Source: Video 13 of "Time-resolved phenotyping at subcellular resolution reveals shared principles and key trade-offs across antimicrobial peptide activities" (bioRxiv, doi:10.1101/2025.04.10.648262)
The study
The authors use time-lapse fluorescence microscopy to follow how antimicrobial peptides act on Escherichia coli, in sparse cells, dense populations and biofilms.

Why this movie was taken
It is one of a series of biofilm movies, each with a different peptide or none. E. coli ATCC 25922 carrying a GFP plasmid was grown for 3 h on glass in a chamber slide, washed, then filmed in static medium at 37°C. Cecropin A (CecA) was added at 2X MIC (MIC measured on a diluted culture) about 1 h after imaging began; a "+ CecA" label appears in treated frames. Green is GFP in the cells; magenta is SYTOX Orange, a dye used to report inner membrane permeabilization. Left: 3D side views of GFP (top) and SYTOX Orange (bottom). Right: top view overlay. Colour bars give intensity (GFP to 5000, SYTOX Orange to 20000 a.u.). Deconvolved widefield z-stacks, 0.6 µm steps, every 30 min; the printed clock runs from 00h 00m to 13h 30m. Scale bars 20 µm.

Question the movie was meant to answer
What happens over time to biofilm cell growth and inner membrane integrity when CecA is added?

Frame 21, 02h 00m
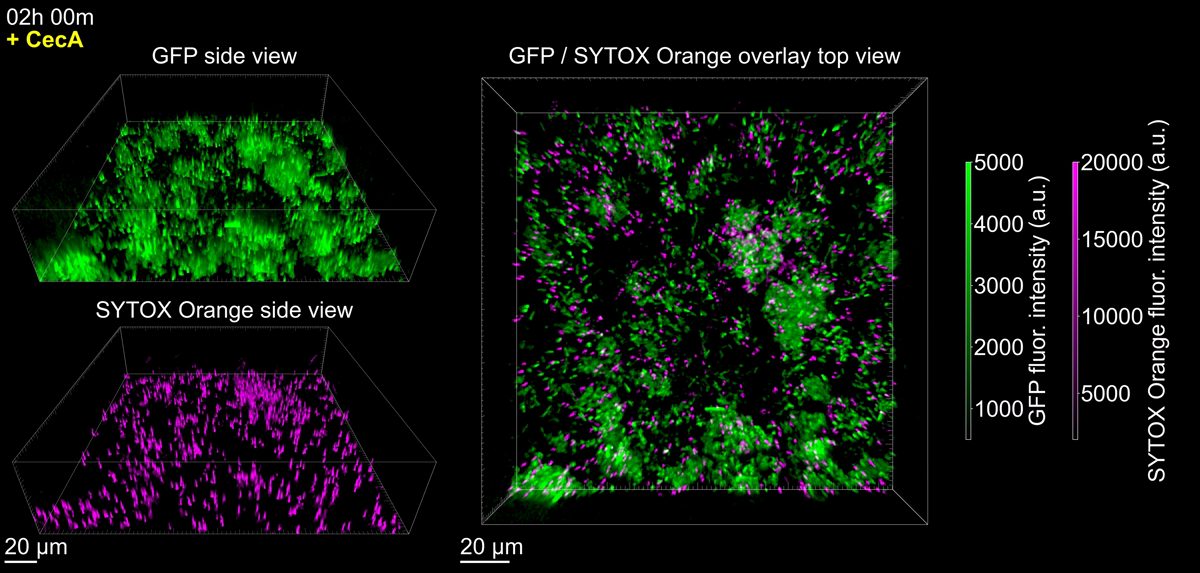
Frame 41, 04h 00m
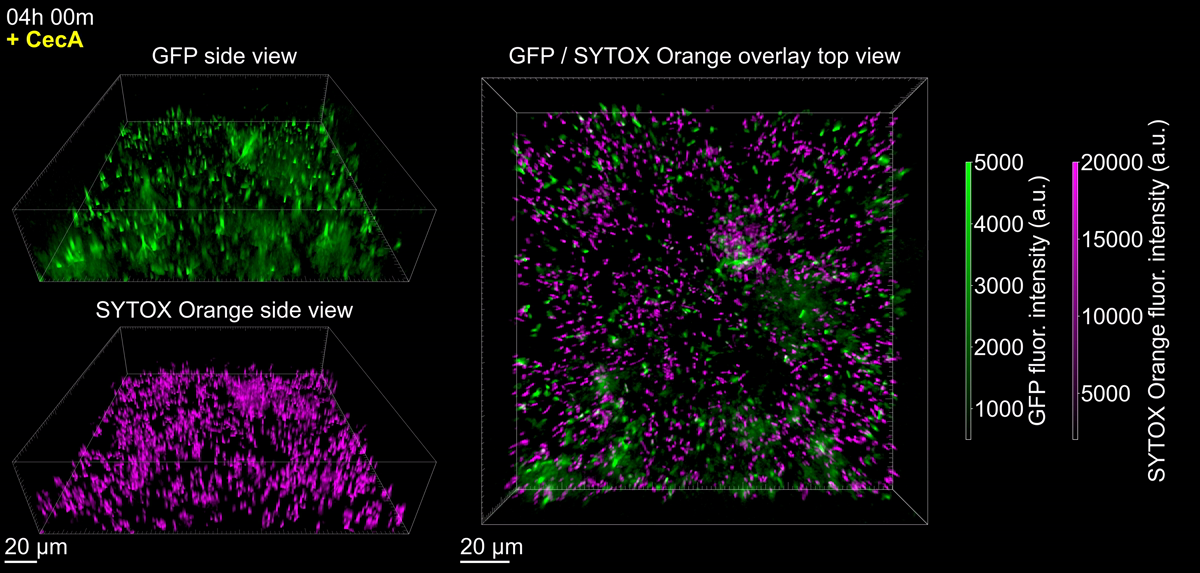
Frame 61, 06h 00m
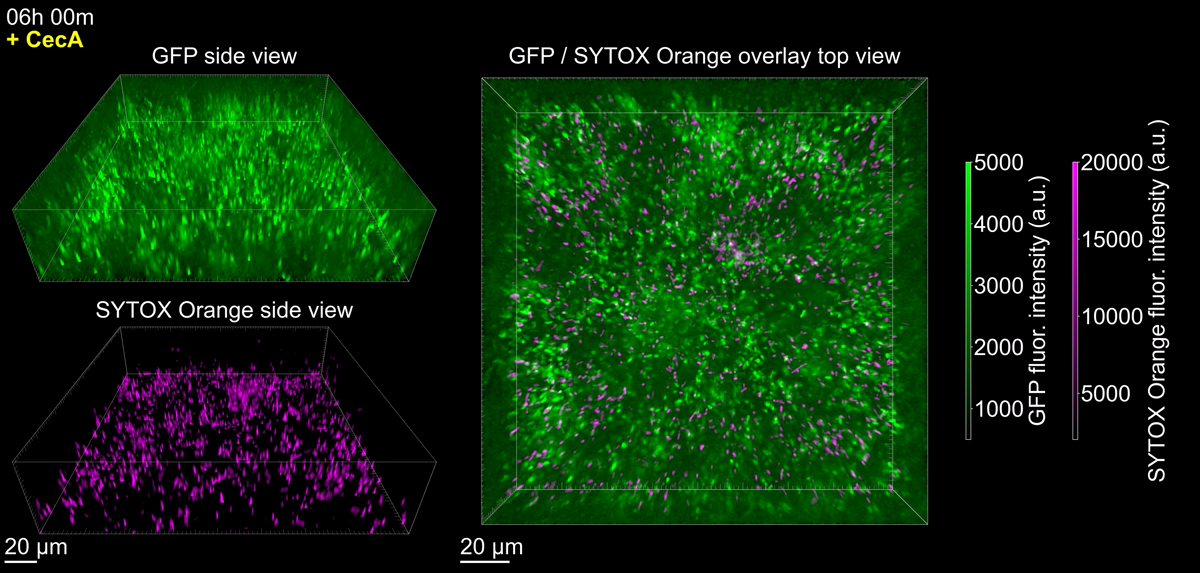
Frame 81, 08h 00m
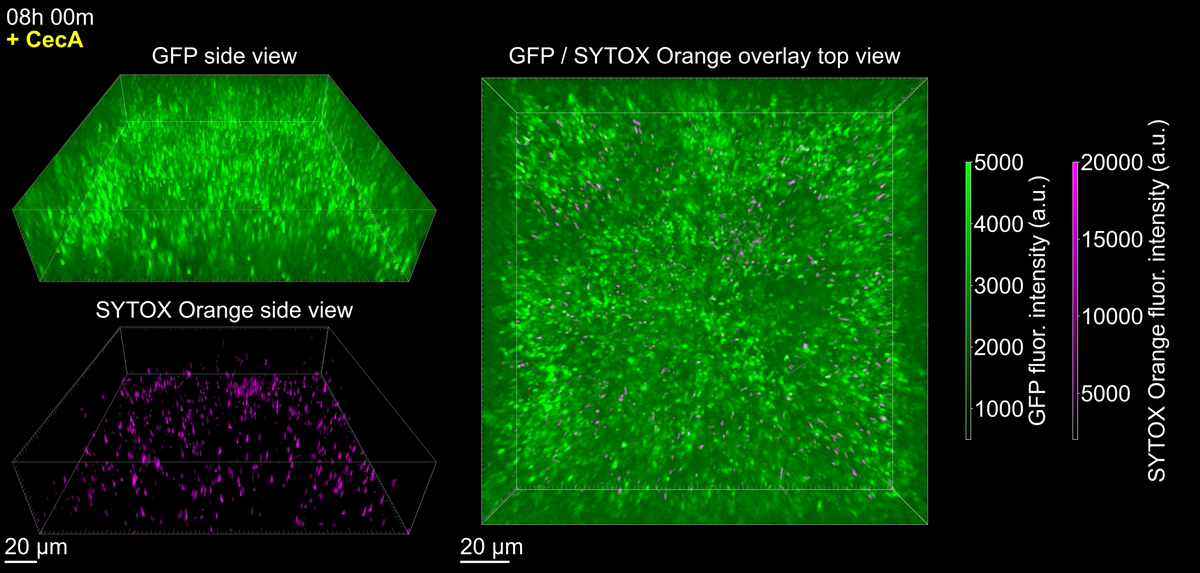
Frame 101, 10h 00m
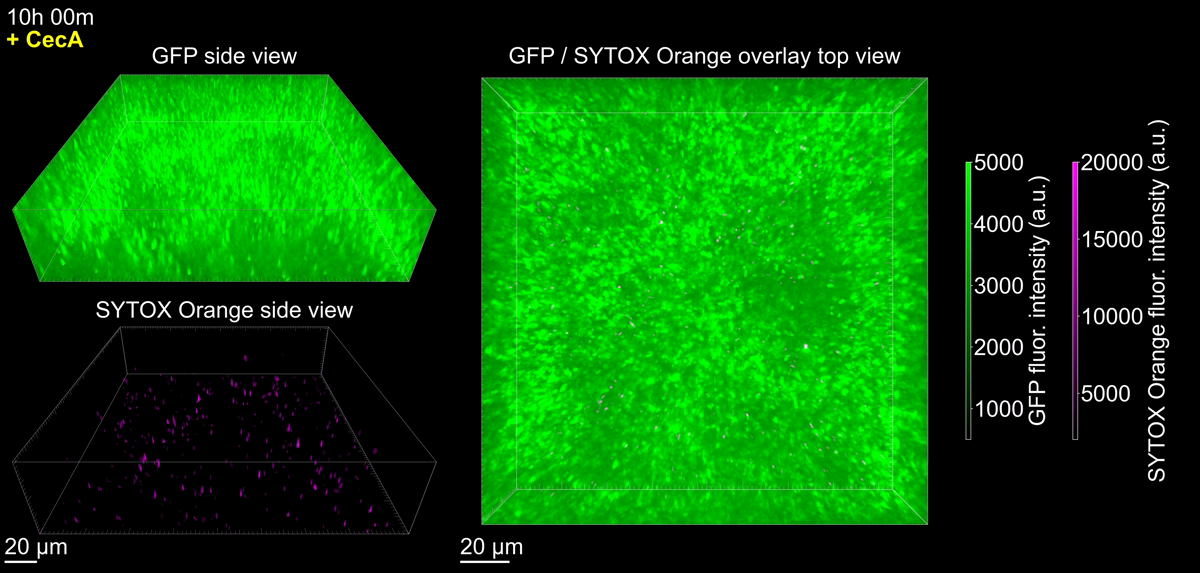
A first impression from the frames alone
The rebound begins as a sharply bounded GFP sheet, followed by discrete moving clouds. Seen: at 4.5 h a banded, curtain-like GFP region with a distinct edge covers one side; at 5 h it is largely gone, and at 5.5 h separate clouds tens of micrometres or less across are present before a uniform haze forms. Uniform growth of independent swimmers would be expected to look smoother. Inference: this could be drifting flocs or a pellicle fragment, clonal clusters of survivors, a collective migrating band toward oxygen, or convection. Motion during the z-scan may create the banding.

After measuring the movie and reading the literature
Passing bacterial clumps probably explain the green sheet
The green curtain seen in one image as bacteria begin to regrow after cecropin A is probably the smeared image of a clump drifting past during the slow focus scan, and the clouds that follow look like floating or settling clumps, which also appear without any drug.

When cecropin A is added to a young E. coli biofilm, many cells take up SYTOX Orange, GFP on the glass fades, and hours later the well fills with green cells. The first reader saw that refilling starts unevenly: a curtain at 4.5 h, clouds at 5.5 h, then haze. The pixels confirm this, while SYTOX-stained cells do not shift. It is three images of one well.

What cannot be tested comes first: there are no raw planes, no drift speed, and no measure of motility or oxygen. One test went against me. I first found the curtain smoother than the clouds, but the cloud boxes included cells on the glass; on wall tiles only, the two do not differ (0.19 and 0.20).

I still think the curtain is probably a passing clump, at about 70%. A blind detector finds one-image hazes in 2 of 2 growth-arrested wells, 7 of 90 time points, so such hazes do not need regrowth, although most are smoother than the cecropin A sheet. The detector finds none without peptide or with indolicidin. The stacks are 73 planes, deconvolved with a static point-spread function and cropped. In rough simulations a drifting clump above the stack becomes a slanted curtain with a straight edge and inner stripe, a still one a round fan, and a still slab of cells stays grainy. A film fragment remains possible.

The clouds look like real clumps. They appear around the start of regrowth in 4 of 4 regrowing movies: cecropin A, no peptide, LL-37 and indolicidin, so they do not depend on cecropin A. The 5.5 h pattern hardly matches 4 h (r 0.10) but partly persists to 6.5 h (r 0.48), as if some clumps settle. Whether they broke off, aggregated as E. coli can (PMC5056481), or grew from survivors is open. A band swimming to oxygen is unlikely.

The paper covers part of this: it mentions floating clusters, washes to remove them, and reports them landing under class II peptides. Fig. S9C shows a fan in the Tur1A 9 h panel that its caption does not mention. Its figures skip 4.5-5.5 h for cecropin A. Floating aggregates are well known (PMC10474055). What is left is modest: a cloud stage not described for these wells, and a caution that passing clumps can look like sheets in slow deconvolved stacks.

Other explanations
Pellicle fragment or other film inside the volume: about 15% for the sheet. For: a straight edge; texture no smoother than clouds. Against: similar hazes in arrested wells. It too is drifting material.
Collective band swimming to oxygen: about 5%. For: edge, short life. Against: one image; hazes in 2 of 2 arrested wells; motility and oxygen not measured.
Clonal clusters of survivors in place: about 10% for the clouds. For: part of the 5.5 h pattern persists to 6.5 h (r 0.48). Against: r only 0.10 between 5.5 and 4.0 h, and clouds occur without peptide.
Motility-driven autoaggregation: about 15% as the origin of the clumps, compatible with the main account. For: known in E. coli (PMC5056481). Against: not tested here.
Convection: may carry clumps; not testable at 30 min.
Stage drift, repeated frames, saturation: rejected.

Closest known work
Nearest: the source preprint (opened). Same: floating clusters in the same wells. Differs: reported landing for class II only. Left as new: only that clump-like clouds are seen around the start of regrowth in 4 of 4 regrowing movies, and that one-image hazes occur.
PMC5056481 (opened at passages): E. coli autoaggregation by motility and AI-2 chemotaxis. Same: suspended clumps. Differs: W3110, no peptide.
PMC10474055 (opened at passages): review of non-attached aggregates. Same: kind of object. Differs: no peptide regrowth.
PMC6298785 (opened at passages): LL37 absorbed by inhibited cells lets others grow. Same: why survivors regrow. Differs: nothing found on clumps.
PMC11239506 (opened at passages): Deconwolf handles image boundaries. Same: software. Differs: moving objects not covered in passages read.
PMC7016129 (opened at passages; abstract): CecA on uropathogenic E. coli biofilms. Same: peptide. Differs: my terms found no time-lapse or detached-clump result.

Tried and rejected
Sheet smoother than clouds: withdrawn, not upheld on wall tiles. Stage drift or rigid field shift: rejected. Repeated frames: by design. Saturation: 0.00 at 4.5-5.5 h. One-image hazes only with regrowth or CecA: rejected by Tur1A and PR-39. Permeabilised cells as source: no displayed SYTOX haze, though signal below display range is not excluded. Tracking clouds: not possible at 30 min.

